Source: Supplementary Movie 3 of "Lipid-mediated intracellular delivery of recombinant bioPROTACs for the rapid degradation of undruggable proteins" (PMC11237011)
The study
The authors design fusion proteins (bioPROTACs) that join a binder for a chosen target to an E3 ubiquitin ligase domain, with the aim of marking that target for destruction. They put them into cells with lipid nanoparticles (LNPs), either as purified protein or as mRNA, and test what happens to the target.

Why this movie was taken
It is one of three live recordings comparing untreated cells, cells given LNPs with bioPROTAC protein, and cells given LNPs with bioPROTAC mRNA. This one is the mRNA condition: the mRNA encodes IpaH9.8-K27 (ligase domain plus a Ras-binding DARPin); the matching figure gives 325 ng/mL. The cells are human 293T stably expressing GFP-KRAS (green; the target, which associates with the inner face of the plasma membrane) and iRFP-CaaX, a membrane marker used for tracking; only green is visible here. Spinning-disk confocal, 40x air objective, one image every 20 min, planned for 12 h; the printed clock (HH:MM) runs from 00:00 to 10:00 in the usable frames. LNPs were pipetted directly into the wells. The scale bar length is not stated for the movie.

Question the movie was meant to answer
Does the GFP-KRAS signal change over the hours after the mRNA LNPs are added, and if so, when, how much, and in which cells?

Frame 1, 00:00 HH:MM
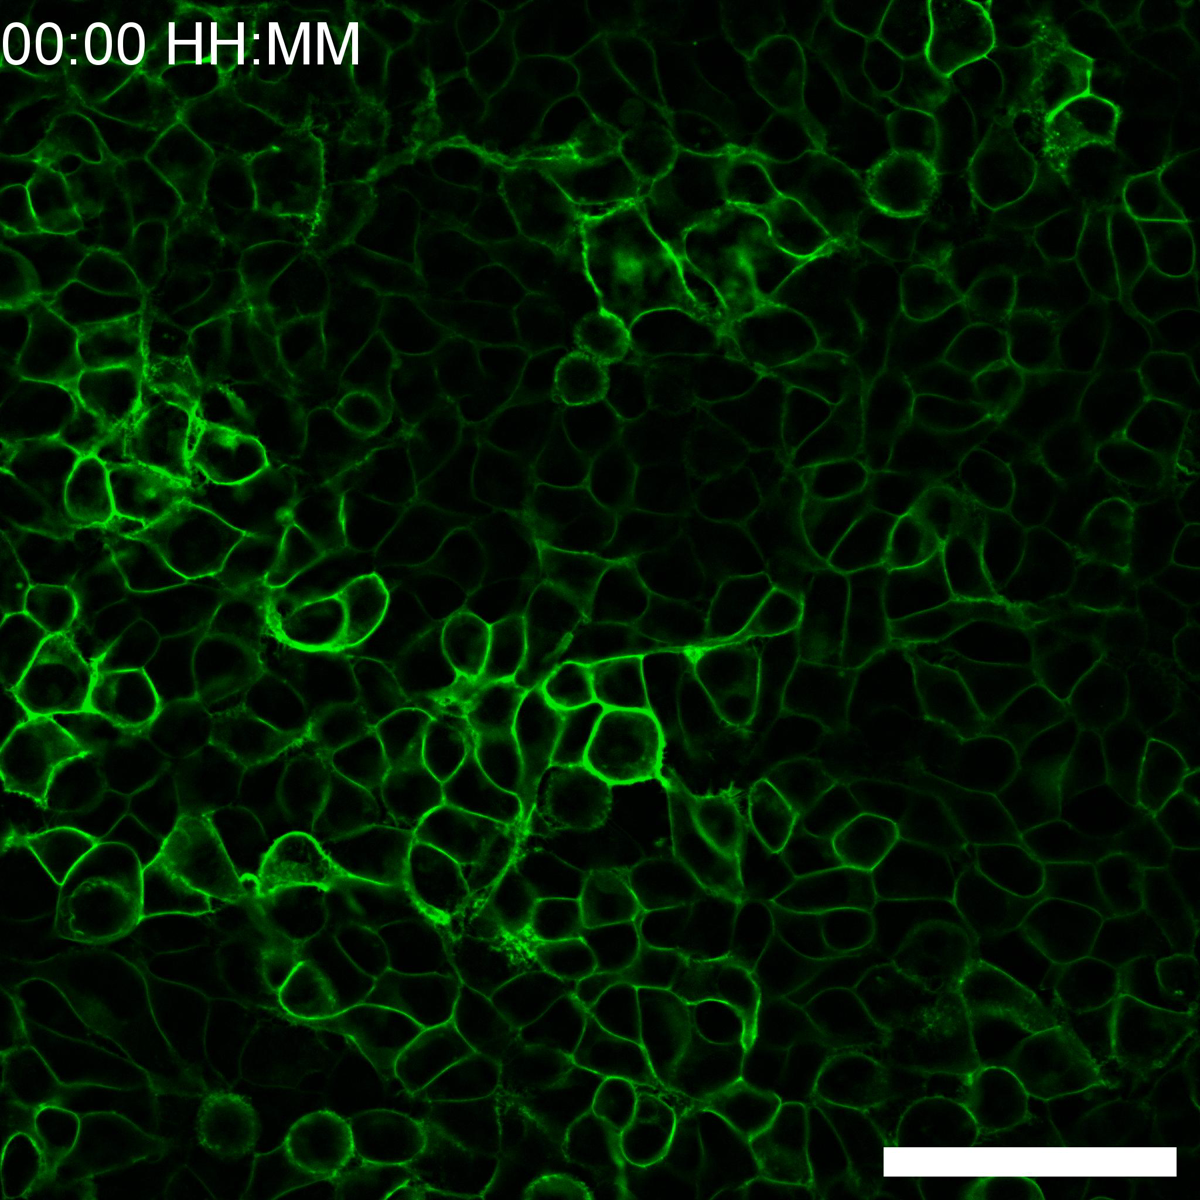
These 293T cells form a nearly confluent sheet in which GFP-KRAS reports the amount and location of the target. KRAS is a small GTPase that relays growth signals from the inner face of the plasma membrane, held there by a farnesyl lipid and a positively charged tail. Here that anchoring looks intact: GFP-KRAS traces thin, continuous cell outlines around mostly dark interiors. Where neighbours touch, each line combines two membranes.

The cells start with very different amounts of target. Small clusters have strong outlines while many neighbours are barely visible, probably reflecting unequal expression of the stable transgene, perhaps shared among sister cells. A few bright cells also hold hazy or patchy internal signal, which could be KRAS in transit on internal membranes or membrane lying in the focal plane. Scattered round cells may be preparing to divide.

The LNPs must now be taken up, and their mRNA must escape endosomes and be translated. The DARPin should then bring the bacterial IpaH9.8 ligase domain to Ras, so that ubiquitinated GFP-KRAS goes to the proteasome and its GFP is lost with it. None of these steps is directly visible, and no loss can be judged yet; this frame is each cell's baseline.

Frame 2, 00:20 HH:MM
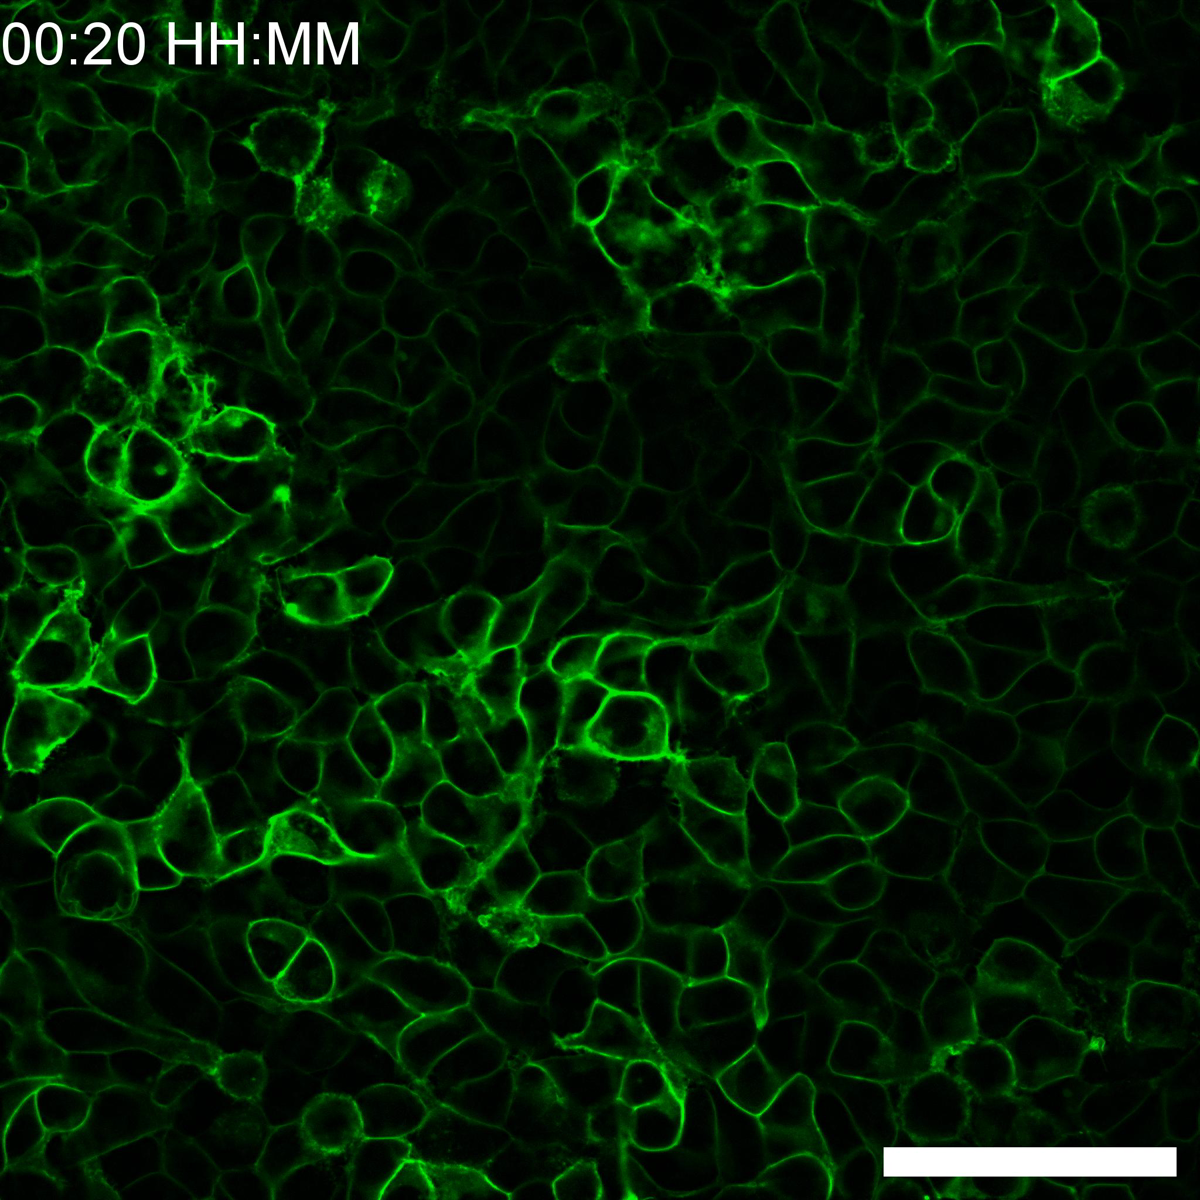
The cells keep GFP-KRAS at the plasma membrane, with no sheet-wide loss yet. Outlines remain continuous and the strongest clusters are still strong. Some edges weaken while others gain signal, as the cells also change shape and shift through the focal plane, so these mixed differences are not evidence of degradation. Twenty minutes is probably too early: the mRNA must still escape endosomes and produce enough ligase to outpace KRAS synthesis.

What does change is the sheet itself, which stays motile and apparently proliferative. Near the upper right, a large round cell is replaced by two smaller round cells side by side, probably daughters of a division, though the 20-minute gap hides the split. Farther down on the right, another cell has become round, possibly entering mitosis. In the upper middle, a pair of small round cells has lost its crisp rings, perhaps by respreading. Division shares out each cell's GFP-KRAS and rounding alters its outline, so a single dimmer edge would be weak evidence of bioPROTAC action.

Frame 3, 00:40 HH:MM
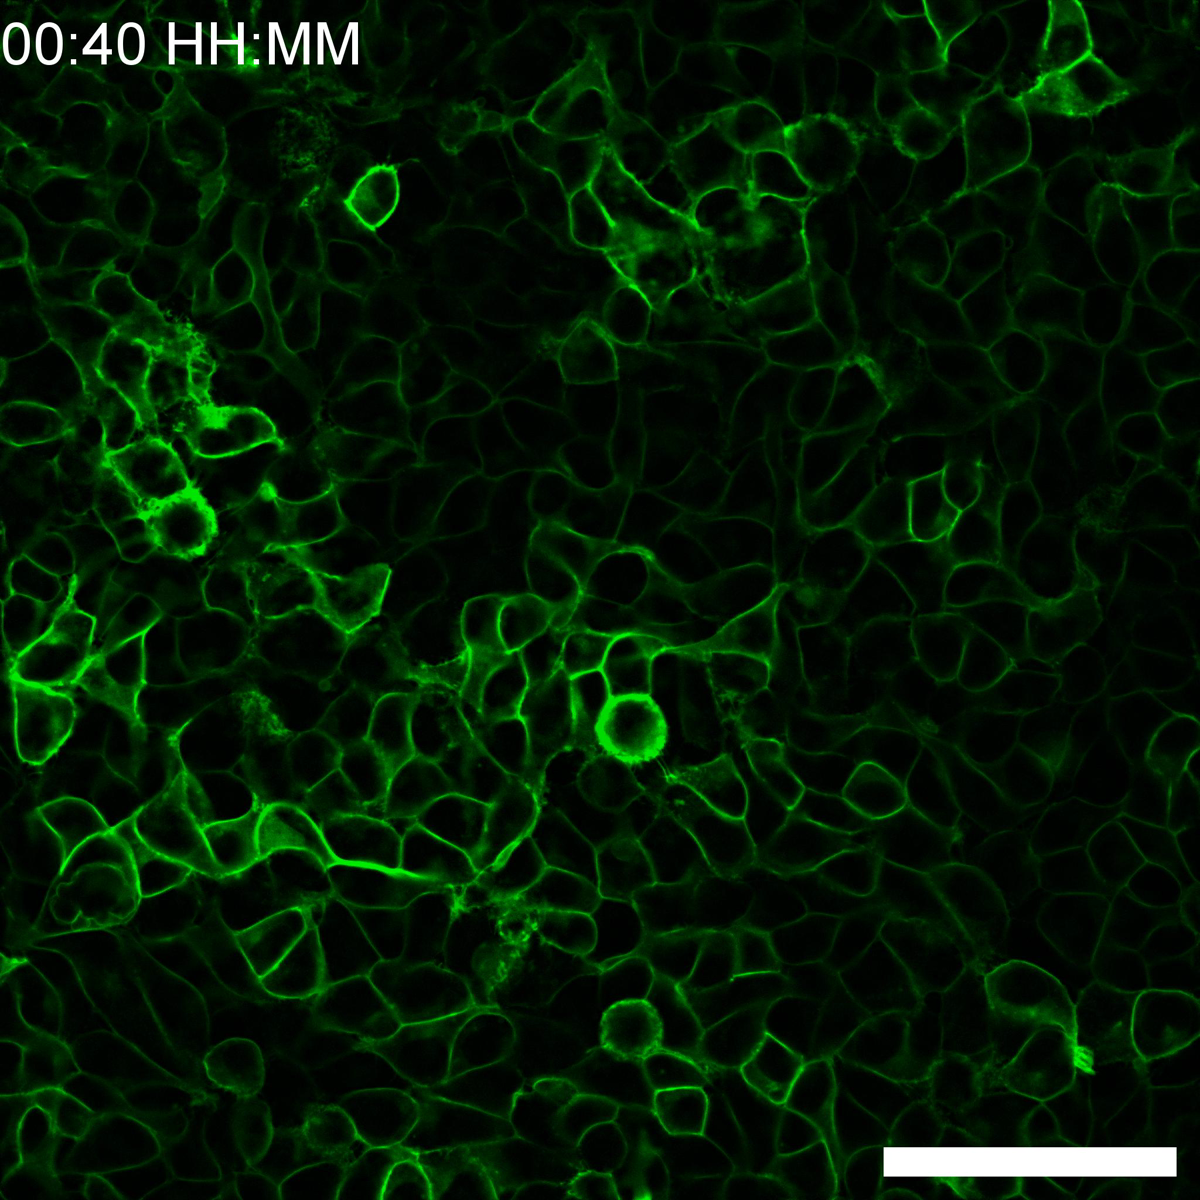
The cells still hold GFP-KRAS at their plasma membranes, and the sheet as a whole shows no convincing loss. Weakly expressing cells keep their thin outlines, while the left and upper clusters look somewhat weaker in places and stronger in others. That fits remodelling and focus shifts better than degradation, though a small early effect in some cells cannot be excluded.

Shape change dominates. In the centre, a strongly expressing polygonal cell has rounded up into a thick, bright ring. Another bright round cell with a ragged rim now sits in the left cluster, and a third lies near the bottom. They are probably entering mitosis, when cells loosen their adhesions and stiffen their cortex, although detachment could look similar. Rounding stands the membrane upright through the focal plane and gathers it into folds, so these brighter rims need not mean more KRAS. The lower-left pair has become more angular, perhaps as daughters respread. The round cell noted earlier on the right no longer shows a clear ring, so its fate is uncertain.

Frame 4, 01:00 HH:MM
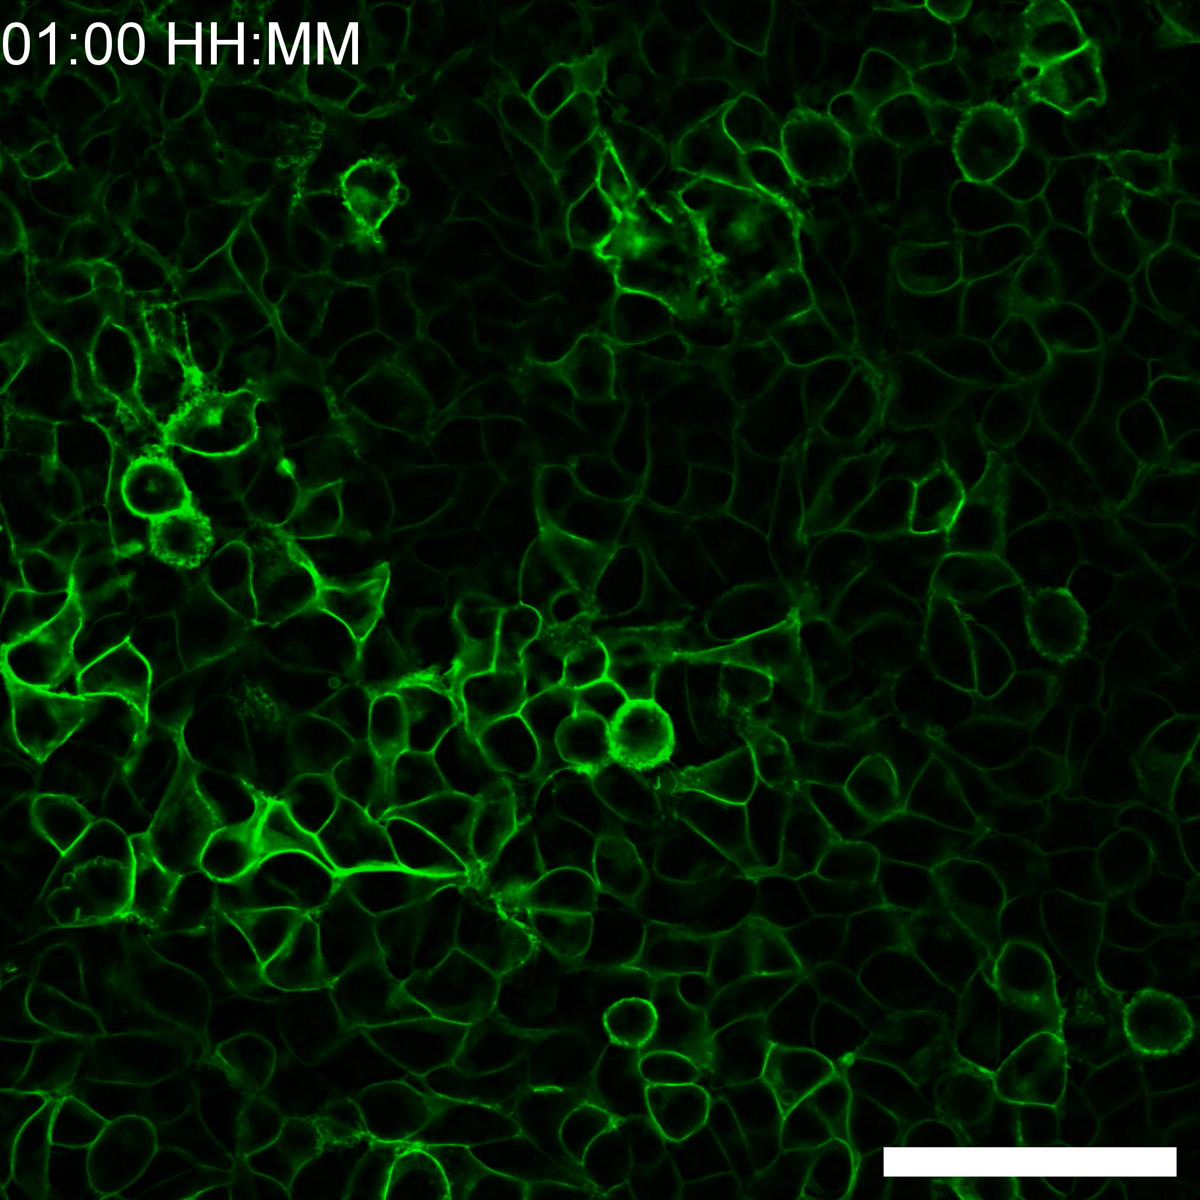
The cells still keep GFP-KRAS at the plasma membrane after an hour, so degradation has not visibly overtaken KRAS supply across the sheet. The long, bright contact in the lower-left cluster persists. Parts of the upper and left clusters have dimmed, but their cells are also reshaping, so early loss there remains unproven. Ligase may already be accumulating unseen.

More cells have rounded. In the left cluster, a polygonal cell beside the ragged round one has become a ring, and other round cells now stand out at upper right, mid-right and lower right. The bright central cell stays round for a second frame, compatible with mitosis lasting tens of minutes. A rounder neighbour now touches it, but its much weaker rim makes a sister less likely than a separate cell changing shape.

The isolated bright cell at upper left has exchanged its smooth outline for an irregular, bleb-like edge. That could reflect cortical contraction, changing adhesion or early injury; one frame cannot distinguish these.

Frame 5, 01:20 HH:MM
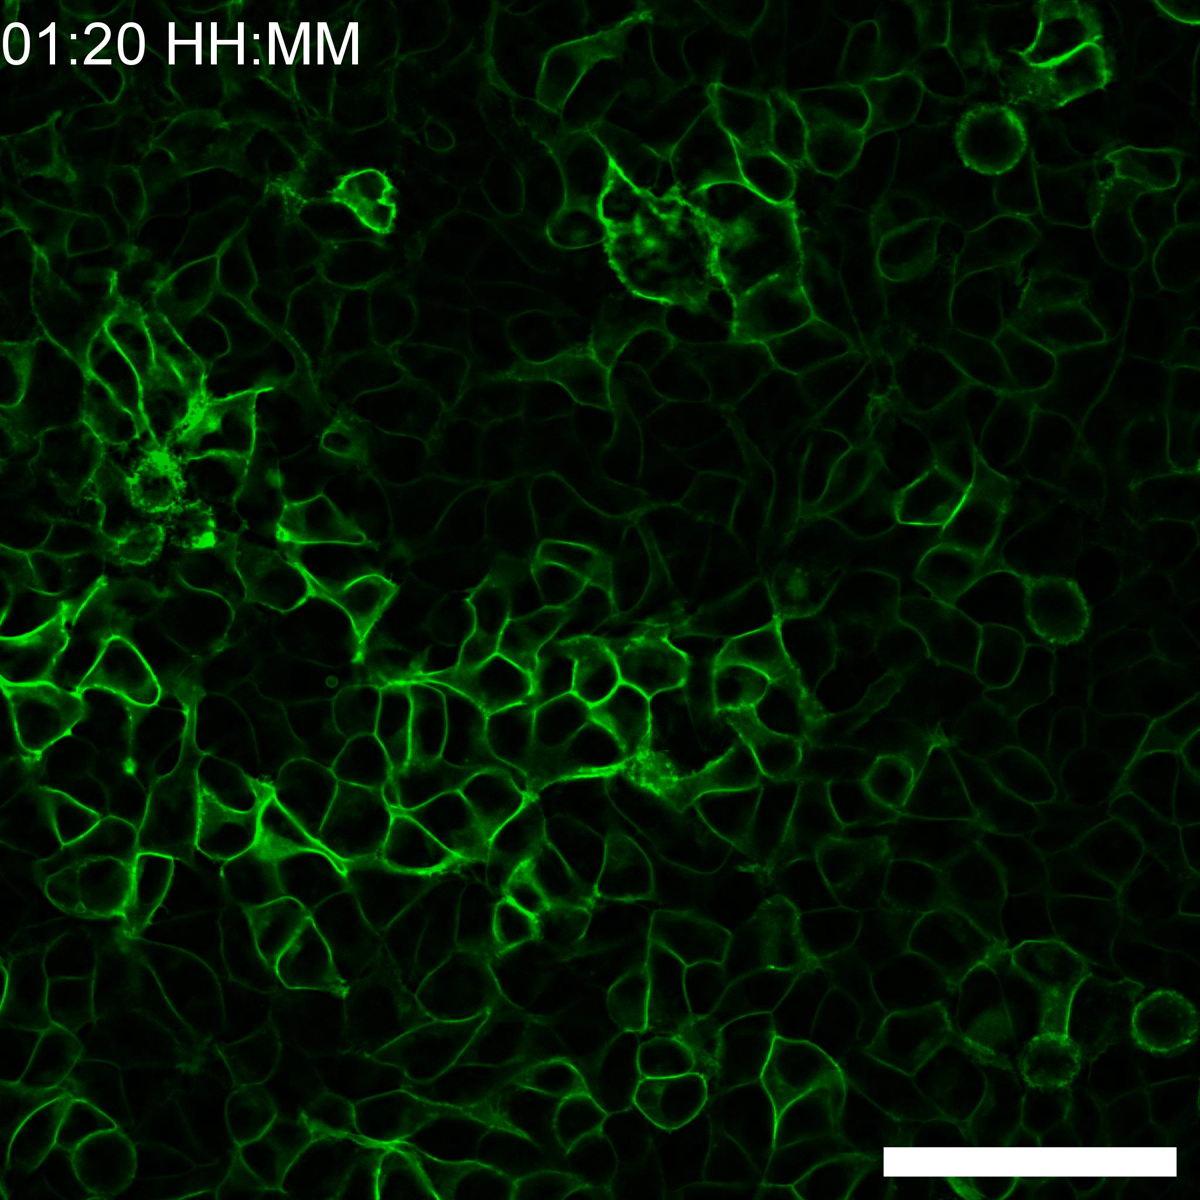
The sheet may be starting to lose GFP-KRAS at 80 minutes, though only slightly. The field's signal above background is about 13% below its start, against about 6% in the paper's companion movie whose signal stays level, evidently the untreated cells. So small a gap could still come from reshaping, and central cells keep strong, continuous outlines, some brighter than before. Ligase could be just beginning to outpace KRAS supply. In the lower-left cluster, the long, straight contact has broken into separate bright edges as its cells rearrange, which points to remodelling rather than degradation.

Several rounded cells have changed state. The bright central ring is gone after two frames, leaving angular cells and a rough, bright membrane patch. It may have divided or simply respread, but no clear daughter pair identifies which. The two round cells in the left cluster have become ragged, with bright clumps, as if their membrane were folding, blebbing or respreading; injury is possible. The irregular cell at upper left now has an internal partition, perhaps a boundary between daughters or a fold. Meanwhile, round cells at upper right, mid-right and lower right persist, so rounding is not synchronised across the sheet.

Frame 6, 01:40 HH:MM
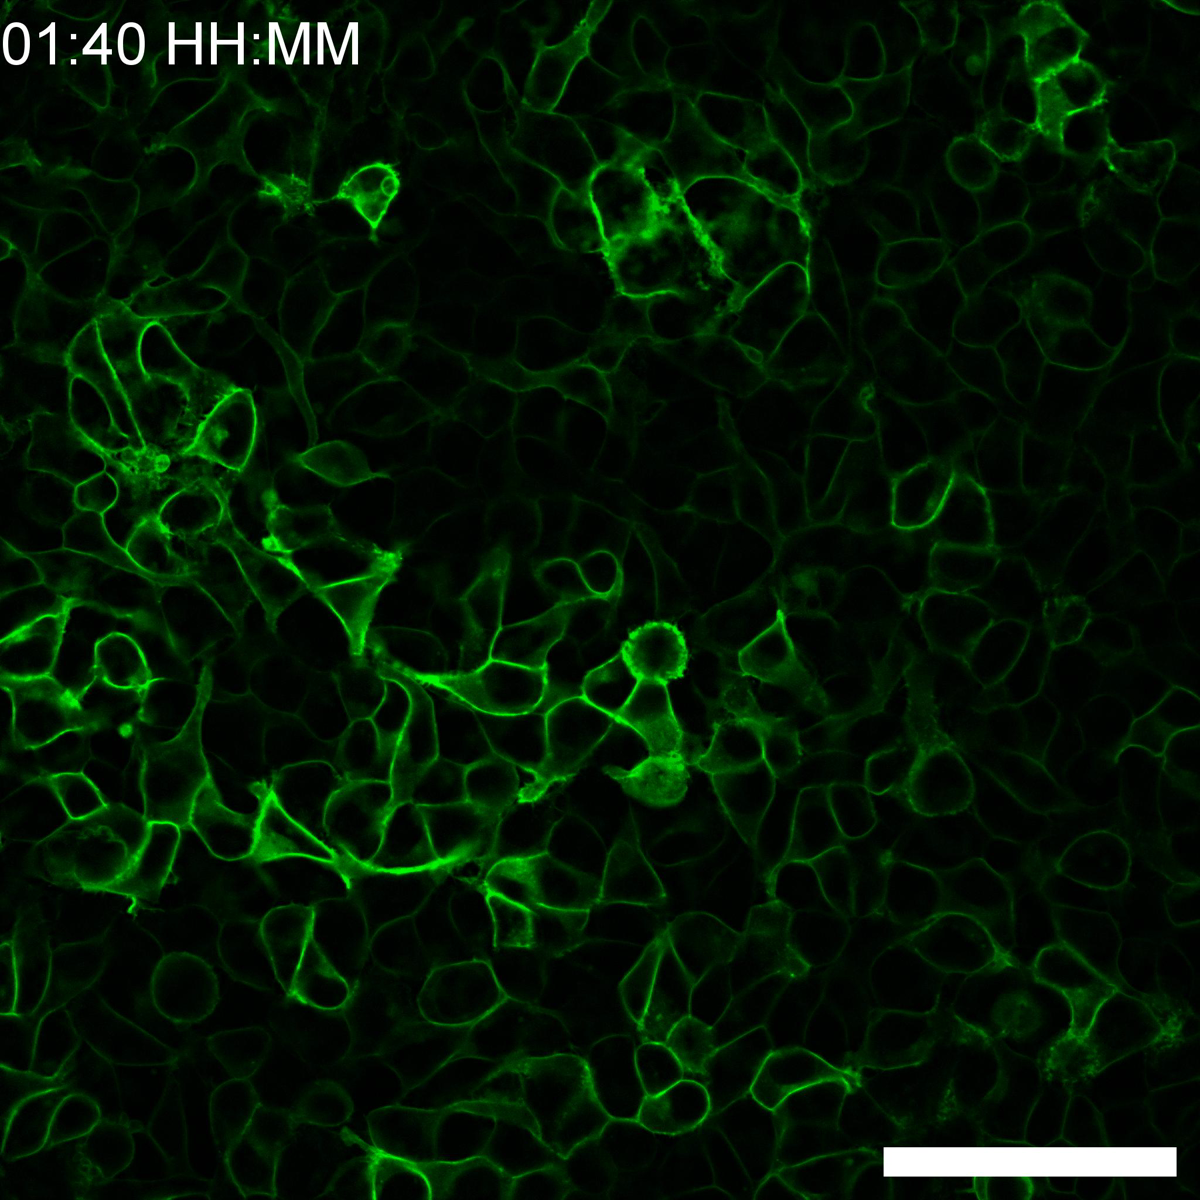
The cells are now losing GFP-KRAS across the field, gently but beyond what untreated cells show. By 100 minutes the signal above background is down by about a fifth, while the level companion movie, evidently the untreated cells, is only about 5% below its start. Weak and strong neighbourhoods dim by similar fractions, so strong edges still look strong and the loss is easy to miss by eye. Ligase made in the first hour is probably beginning to remove KRAS faster than cells resupply it. The remaining GFP-KRAS still lines plasma membranes.

Rounding continues to turn over. In the central cluster, a polygonal cell has probably become the new bright ring with a short, spiky rim, consistent with mitotic entry, where retraction fibres and membrane folds often roughen the surface. Just below it, a cell shows GFP-KRAS across its whole face, probably because the focal plane grazes its membrane. In the left cluster, smooth-edged cells now occupy the area of the ragged round ones, favouring respreading over injury, although clumps remain. At upper right, two smaller rounded outlines lie near the former large ring, possibly daughters. The mid-right and lower-right rings are gone, leaving rough patches at lower right, so those cells' fates are unclear.

